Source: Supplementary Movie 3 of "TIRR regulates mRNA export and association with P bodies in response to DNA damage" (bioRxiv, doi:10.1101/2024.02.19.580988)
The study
The authors use cultured human cells to ask what TIRR does with RNA after DNA damage, and where in the cell TIRR is found.

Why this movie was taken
It is one of three live-imaging conditions (no damage, damage, damage plus drug); by the caption number and text this is damage plus drug, though no label in the frames confirms it. U2OS cells carry TIRR fused to photoactivatable GFP (green; becomes much brighter where hit by violet light) and mCherry-LaminB1 (red; marks the nuclear border). Cells were treated with leptomycin B, an inhibitor of the export receptor XPO1, and DNA breaks were induced by ionising radiation just before imaging. The violet laser (405 or 413 nm; the paper gives both) was aimed at a single point within the nucleus. Single merged panel, spinning disc confocal, one image every 4 s for about 2 min; no clock printed. Scale bar 10 µm. Which cell was activated, and in which frame, is not marked.

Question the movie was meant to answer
After photoactivation in the nucleus of irradiated, leptomycin B-treated cells, how is the green TIRR signal distributed between nucleus and cytoplasm over time?

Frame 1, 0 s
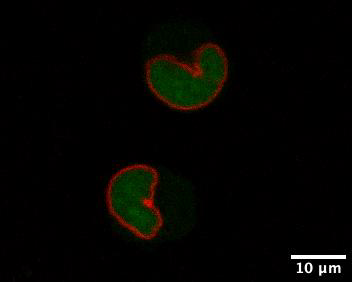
TIRR is a small RNA-binding protein that, in other work, binds 53BP1 and masks the domain 53BP1 uses to recognise chromatin at DNA breaks; damage loosens that complex. Freed TIRR could stay in the nucleus or leave through nuclear pores. XPO1 carries cargo with export signals outward, and leptomycin B blocks it by modifying its cargo-binding groove. Photoactivating TIRR at one nuclear point marks molecules that were nuclear at that moment, so signal later appearing in the cytoplasm would suggest exit. If exit needs XPO1, the marked pool should stay inside. Slow leakage remains possible, since TIRR-GFP monomers (about 50 kDa) are near the pores' passive limit, though dimers would cross less easily.

Both cells are in interphase, with LaminB1 forming a continuous rim around indented nuclei; the bright spot at each cleft is probably folded envelope. TIRR is already concentrated in both nuclei, with only a faint haze in the cytoplasm beside each indentation. It is spread fairly evenly, without obvious foci or a hot spot at an activation point. This could be the weak glow of unactivated PA-GFP, or label already activated and mixed by diffusion; one frame cannot say. The nuclear bias fits blocked export, but does not yet demonstrate it.

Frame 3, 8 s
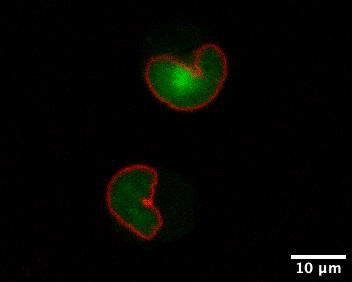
A marked pool of nuclear TIRR now exists in the upper cell, because the violet pulse converted PA-GFP there between 4 and 8 s. TIRR is brightest in a patch about 4 µm wide beside the nuclear cleft, fading across the larger lobe. The neighbouring nucleus gained nothing, so it serves as an unactivated reference. This settles the earlier question: the even signal at 0 s was pre-activation glow.

The broad gradient suggests that many TIRR molecules are mobile and already diffusing from the target, though the spread of the violet beam probably contributes. The lobe beyond the cleft has not brightened, so mixing is incomplete; the infolded envelope probably lengthens the path, and transient binding to RNA, 53BP1 or chromatin could slow it. The pulse's exact timing is unknown, so no diffusion rate follows.

The cytoplasm has brightened only within about 2 µm of the envelope facing the target, while the rest of the cap is unchanged. This narrow gain could be blur from the bright patch, or cytoplasmic TIRR that the edge of the beam activated directly. It is therefore not evidence of export, and it is too early to credit blocked XPO1.

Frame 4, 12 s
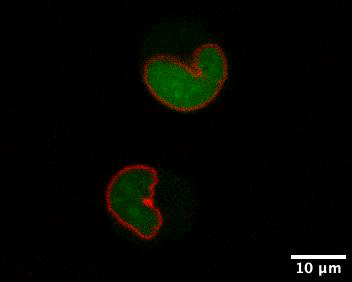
The activated TIRR spreads through nearly the whole upper nucleus within one 4 s interval, so most of it is mobile. The patch beside the cleft has flattened, and the lobe beyond it has brightened to about two-thirds of the main lobe's gain. The mean nuclear signal in this plane stays the same from 8 to 12 s, as redistribution rather than further activation would produce.

Crossing roughly 6 µm in a few seconds implies effective diffusion of a few µm²/s, too fast for a protein mostly held on chromatin. Brief binding to RNA or 53BP1 remains possible, but no obvious immobile pool stays at the target. The infolded envelope therefore delays mixing only briefly.

The activated cell's cytoplasm also brightens, by roughly 40% over its resting haze, while the neighbour's does not. The gain reaches evenly across the cap to the cell edge, whereas nuclear glare dies away within about 2 µm on the cytoplasm-free side, so glare spreading sideways is not enough. Some TIRR in the cytoplasm, or in nucleus above or below this plane, now carries the mark. Cytoplasmic molecules activated directly near the target and then diffusing are the likeliest source; a very quick escape is not excluded. Even so, TIRR drops sharply at the LaminB1 rim and most of the mark is inside.

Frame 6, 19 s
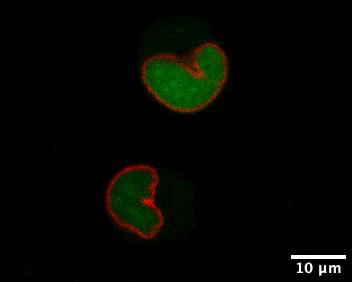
Marked TIRR nears the end of its mixing within the upper nucleus. The lobe beyond the cleft goes from about two-thirds to nine-tenths of the main lobe's gain between 12 and 19 s, so diffusion has levelled most of the gradient. The slight remaining difference may be a residual gradient, or less TIRR may be accommodated there among chromatin and nucleoli. No clear repair-like foci appear, although 53BP1 itself is unlabelled.

Nuclear TIRR shows no loss. The activated cell's cytoplasm keeps brightening, to roughly 55 to 60% above its resting haze, but each step is smaller than the last. This slowing course parallels the mixing inside the nucleus, as expected if a little cytoplasmic TIRR was activated directly and is now spreading. A brief early escape, or out-of-focus nuclear TIRR, could look alike.

Marked molecules can now reach pores around the whole envelope, so delayed arrival at the rim no longer explains why most stay inside. Blocked XPO1 could, but so could slow pore passage: in other cells, a GFP fusion near this size crosses the envelope much more slowly than GFP alone (PMC2843706).

At the cleft, LaminB1 now resolves into a small loop, supporting a folded envelope; slight nuclear movement or focus drift probably exposed it.

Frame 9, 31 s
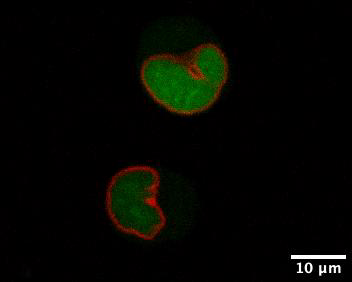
Marked TIRR stays inside the upper nucleus while its mixing finishes. The lobe beyond the cleft now nearly matches the main lobe. This favours a small residual gradient over lasting exclusion from that lobe, although a slight focus change could contribute.

The main lobe's faint, irregular brighter streaks, hinted at since about 12 s, become clearer by 27 and 31 s. They probably reflect uneven space between chromatin and nucleoli, or brief binding to RNA, rather than repair foci, which are usually compact and round. The LaminB1 outlines of both nuclei have widened since the start, the activated one by roughly 15% in area. Because both cells and both clefts change together, a shift in focus is the likeliest cause, though some swelling is possible.

The rise in cytoplasmic signal has levelled off by about 27 s, at roughly 60% above its resting haze, with no nuclear loss. Export fast enough to produce that early rise would be expected to continue, unless return were equally fast. The levelling therefore favours a small cytoplasmic pool activated by the pulse itself. Sustained bulk exit is unlikely here, as expected if XPO1 is blocked, but without the drug-free comparison retention cannot be assigned to XPO1. The unactivated neighbour keeps its dim nuclear signal.

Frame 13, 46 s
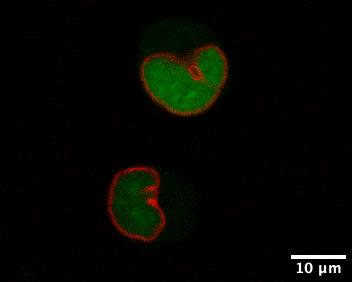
Marked TIRR remains overwhelmingly nuclear nearly 40 s after activation, with the two lobes similarly bright and no nuclear loss. The activated cell's cytoplasm stays near the level it reached by about 27 s; the difference between 31 and 46 s is no larger than the fluctuation in the unactivated neighbour. Steady leakage of marked TIRR is therefore not detected. Blocked XPO1 fits this retention, as does slow passive pore crossing.

The uneven streaks in the main lobe persist in the same region, and from about 35 s two small TIRR-poor pockets lie beside them. Because most TIRR is mobile, this probably reflects a lasting nuclear layout, such as spaces between chromatin and nucleoli or sites of brief binding, through which molecules keep exchanging. The streaks still do not resemble compact repair foci.

In the unactivated neighbour, LaminB1 now shows two distinct folds at the cleft, and the lower border has become smoother. The nucleus has probably tilted, deformed slightly or shifted in focus; its dim TIRR signal stays contained.

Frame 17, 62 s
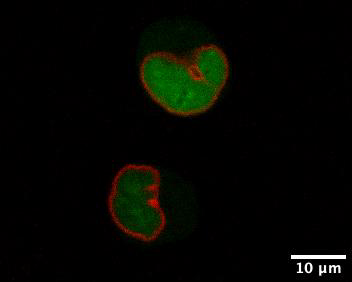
Most marked TIRR is still nuclear almost a minute after activation, with both lobes bright and no loss. The activated cell's cytoplasmic cap is barely changed between 46 and 62 s, so steady leakage gains no support. In this plane the visible cytoplasm is compact, so substantial exit should not be hidden by dilution. Retention therefore dominates, as expected with blocked XPO1, though a drug-free comparison is still needed.

The two small dark pockets beside the main lobe's bright streaks stay in place. TIRR is probably partly excluded there by dense chromatin or a nucleolar region, so the streaks may partly be the edges of these pockets.

The neighbour's LaminB1 rim changes gradually, its rounded top flattening and then dipping slightly, which suggests a flexible envelope under shifting forces or a small focus change.

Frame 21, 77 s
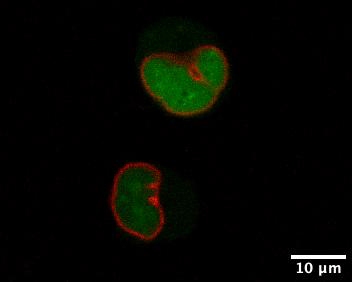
Marked TIRR stays overwhelmingly nuclear some 70 s after activation, with no evident loss from either lobe, and the diffuse cytoplasmic signal does not strengthen between 62 and 77 s. Any net exit is too slow to resolve here. Continued retention fits blocked XPO1, but slow passive pore crossing would look the same.

Within the activated cell's cytoplasm, a small spot under 1 µm across emerges from about 66 to 70 s and stays put, joining a fainter one near the cell edge that was already discernible soon after activation. They could be RNA granules that hold TIRR, vesicles, or autofluorescent bodies drifting into focus; nothing here identifies them, or shows that their signal left the nucleus.

The small dark pockets in the main lobe persist, supporting stable regions that partly exclude TIRR while mobile molecules mix around them.

The neighbour's LaminB1 rim loses the shallow dip at its top and becomes rounded by 74 s, so that deformation was reversible. The activated nucleus bends inward along its lower-left border by about 0.4 µm, deeper than a faint bend around 50 s, and a faint LaminB1 seam from the cleft's loop reaches the opposite border. Cytoskeletal forces or small nuclear movements probably flex both envelopes, although focus drift could contribute. Neither change is accompanied by visible TIRR escape.

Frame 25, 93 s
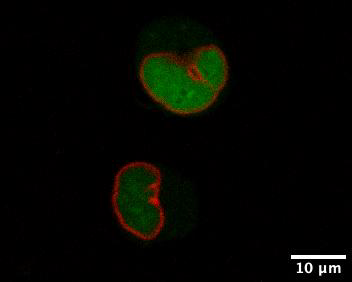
Marked TIRR remains nuclear about 85 s after activation, with both lobes still bright and no clear step up in the diffuse cytoplasmic signal. Because mixing took only about 10 to 20 s, marked molecules have had ample time to reach the envelope repeatedly. Exit with a half-time of tens of seconds should by now have dimmed the nucleus visibly. Bleaching would only exaggerate such a loss, and the unactivated neighbour has not brightened, so gradual activation by the imaging light is unlikely to be masking it. The pool is therefore held by slow envelope crossing, as expected with XPO1 blocked, although slow passive passage alone is not excluded.

The small dark pockets in the main lobe persist, consistent with stable regions that partly exclude TIRR. In the cytoplasmic cap, the newer of the two small spots stands out more clearly, either because it gains signal or because it moves into focus, while the cytoplasm around it does not change clearly.

The inward bend in the activated nucleus's LaminB1 rim largely smooths out by 93 s, so it was probably a reversible flexing or a small focus change, again without visible escape of TIRR.

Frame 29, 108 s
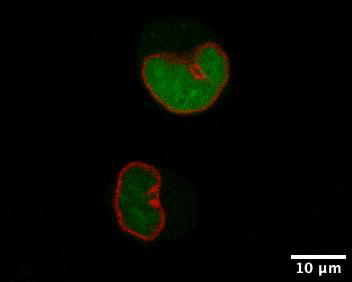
Marked TIRR remains nuclear about 100 s after activation, evenly shared by both lobes, while the diffuse cytoplasmic signal shows no clear gain. The nuclear signal has fallen only about 2% since 46 s, no more than the unactivated neighbour's, so bleaching or focus can explain it. Any net exit therefore probably has a half-time of many minutes. This extends the retention expected with XPO1 blocked without excluding slow passive crossing.

The infolded envelope of the activated nucleus changes most. At 93 s a faint LaminB1 seam runs from the loop to the opposite border. It fades over the interval, leaving the lobes openly joined by 108 s, and the slight notch where it met the border smooths out. The fold probably shifted relative to the focal plane, through nuclear flexing or focus drift. It is probably an incomplete partition, which would explain why TIRR crossed between the lobes quickly after only a brief delay.

One dark pocket dims in contrast for a few seconds and returns in the same place, while its neighbour stays clear. These TIRR-poor regions are probably lasting small bodies near the edge of focus. The two small cytoplasmic spots also hold their positions.

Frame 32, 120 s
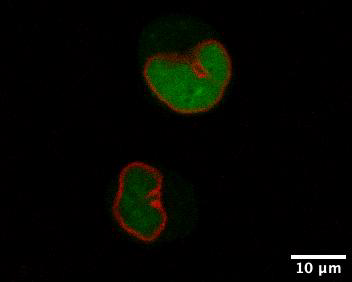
Marked TIRR ends the movie still held in the nucleus, about 112 s after activation. Both lobes stay bright and the cytoplasmic cap gains nothing clear over these 12 s. In this one activated cell, TIRR therefore moves freely within the nucleus but crosses the envelope too slowly to see, while the small cytoplasmic pool that brightened within the first 20 s of activation stays near its plateau. That is the outcome expected if XPO1 exports TIRR after damage and leptomycin B blocks it. Showing that XPO1 is responsible still needs the damage-only movie, since slow passive passage would look similar.

The two dark pockets and the bright streak beside them shift together as the activated nucleus moves sideways by about half a micrometre. This suggests lasting TIRR-poor bodies that belong to the nucleus's own layout.

The unactivated neighbour's LaminB1 rim progressively bends inward opposite its cleft, narrowing the nucleus at a waist. The activated nucleus regains a slight dent where the faint seam met its border. Cytoskeletal forces probably flex both envelopes, with possible focus drift, and TIRR stays contained.

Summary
TIRR moves freely within the nucleus, while the nuclear envelope limits its exchange with the cytoplasm. In other work, DNA damage loosens TIRR from 53BP1 (PMC9638026) and XPO1 exports the freed protein (PMC11618752), a route leptomycin B should block. At 0 s, the dim, unactivated TIRR-PA-GFP was already mainly nuclear in both cells. Between 4 and 8 s, photoactivation marked TIRR beside the cleft of one nucleus. By 12 s the marked TIRR had reached most of that nucleus, and by 19 to 31 s its two lobes were nearly equal, so most molecules were mobile. The activated cell's cytoplasm brightened at once, between 8 and about 27 s, to roughly 60% above its faint resting level, then stayed nearly flat. From then until 120 s the marked pool stayed inside the LaminB1 rim, dimming by only a few percent, much like the unactivated neighbour. Both envelopes flexed, through cell forces or focus drift, without visible TIRR escape. No compact repair-like foci appeared in the nucleus.

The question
Photoactivated TIRR stays overwhelmingly nuclear for about 112 s, evenly shared between the lobes. The added cytoplasmic signal is about one-sixth of the nuclear gain. It appears in the first 20 s and then levels off, so it is probably cytoplasmic TIRR activated directly by the beam, with out-of-focus nuclear signal or a brief early escape as alternatives. The 8 s frame shows where the marked pool began, 12 to 31 s show it mixing, and 46, 93 and 120 s show retention.

The companion movies strengthen the case for XPO1. From about 35 to 120 s the activated nucleus in the damage-only movie loses roughly 14% of its signal, with its neighbour losing about 3%; here the nucleus loses about 3%, and the undamaged cell also loses about 3%. Resting TIRR is only about 1.2 to 1.5 times brighter in the nucleus than in the cytoplasm in those movies, against about five times here, although display settings differ and may exaggerate the contrast. With one activated cell per movie, and some activation outside the nucleus in the damage-only cell too, slow passive crossing or differences between cells are not excluded. More cells are needed.

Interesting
1. Most marked TIRR left the target within seconds, with no obvious immobile pool. Any binding to RNA or chromatin is therefore probably brief. I am fairly confident about mobility, less so about binding. Fluorescence correlation spectroscopy or single-molecule tracking, with RNA-binding mutants and PA-GFP alone, could test it.

2. Small bodies stand out in both compartments. In the activated nucleus, two TIRR-poor pockets, up to about 1 µm across, lie beside a brighter streak from about 35 s and move with the nucleus. In its cytoplasm, two bright spots under 1 µm across hold their positions, one discernible soon after activation and one from about 66 to 70 s. The pockets could be dense chromatin or parts of nucleoli; the spots could be RNA granules holding TIRR, vesicles or autofluorescence, and the companion cells have cytoplasmic spots even before activation. Their presence is fairly certain, their identity is not. DNA, nucleolar and RNA-granule markers, imaged in z-stacks, could identify them.

3. Both nuclei are deeply indented beside a compact cytoplasmic cap, and their outlines change within two minutes. Cells in the companion movies are spread out, so rounding or poor attachment probably contributes; LaminB1 overexpression alone is less likely, since those cells carry it too. Whether the drug or radiation causes the rounding is a guess, and focus drift may exaggerate the motion. Volumetric imaging with cytoskeletal inhibitors and undamaged or drug-free controls would separate these.

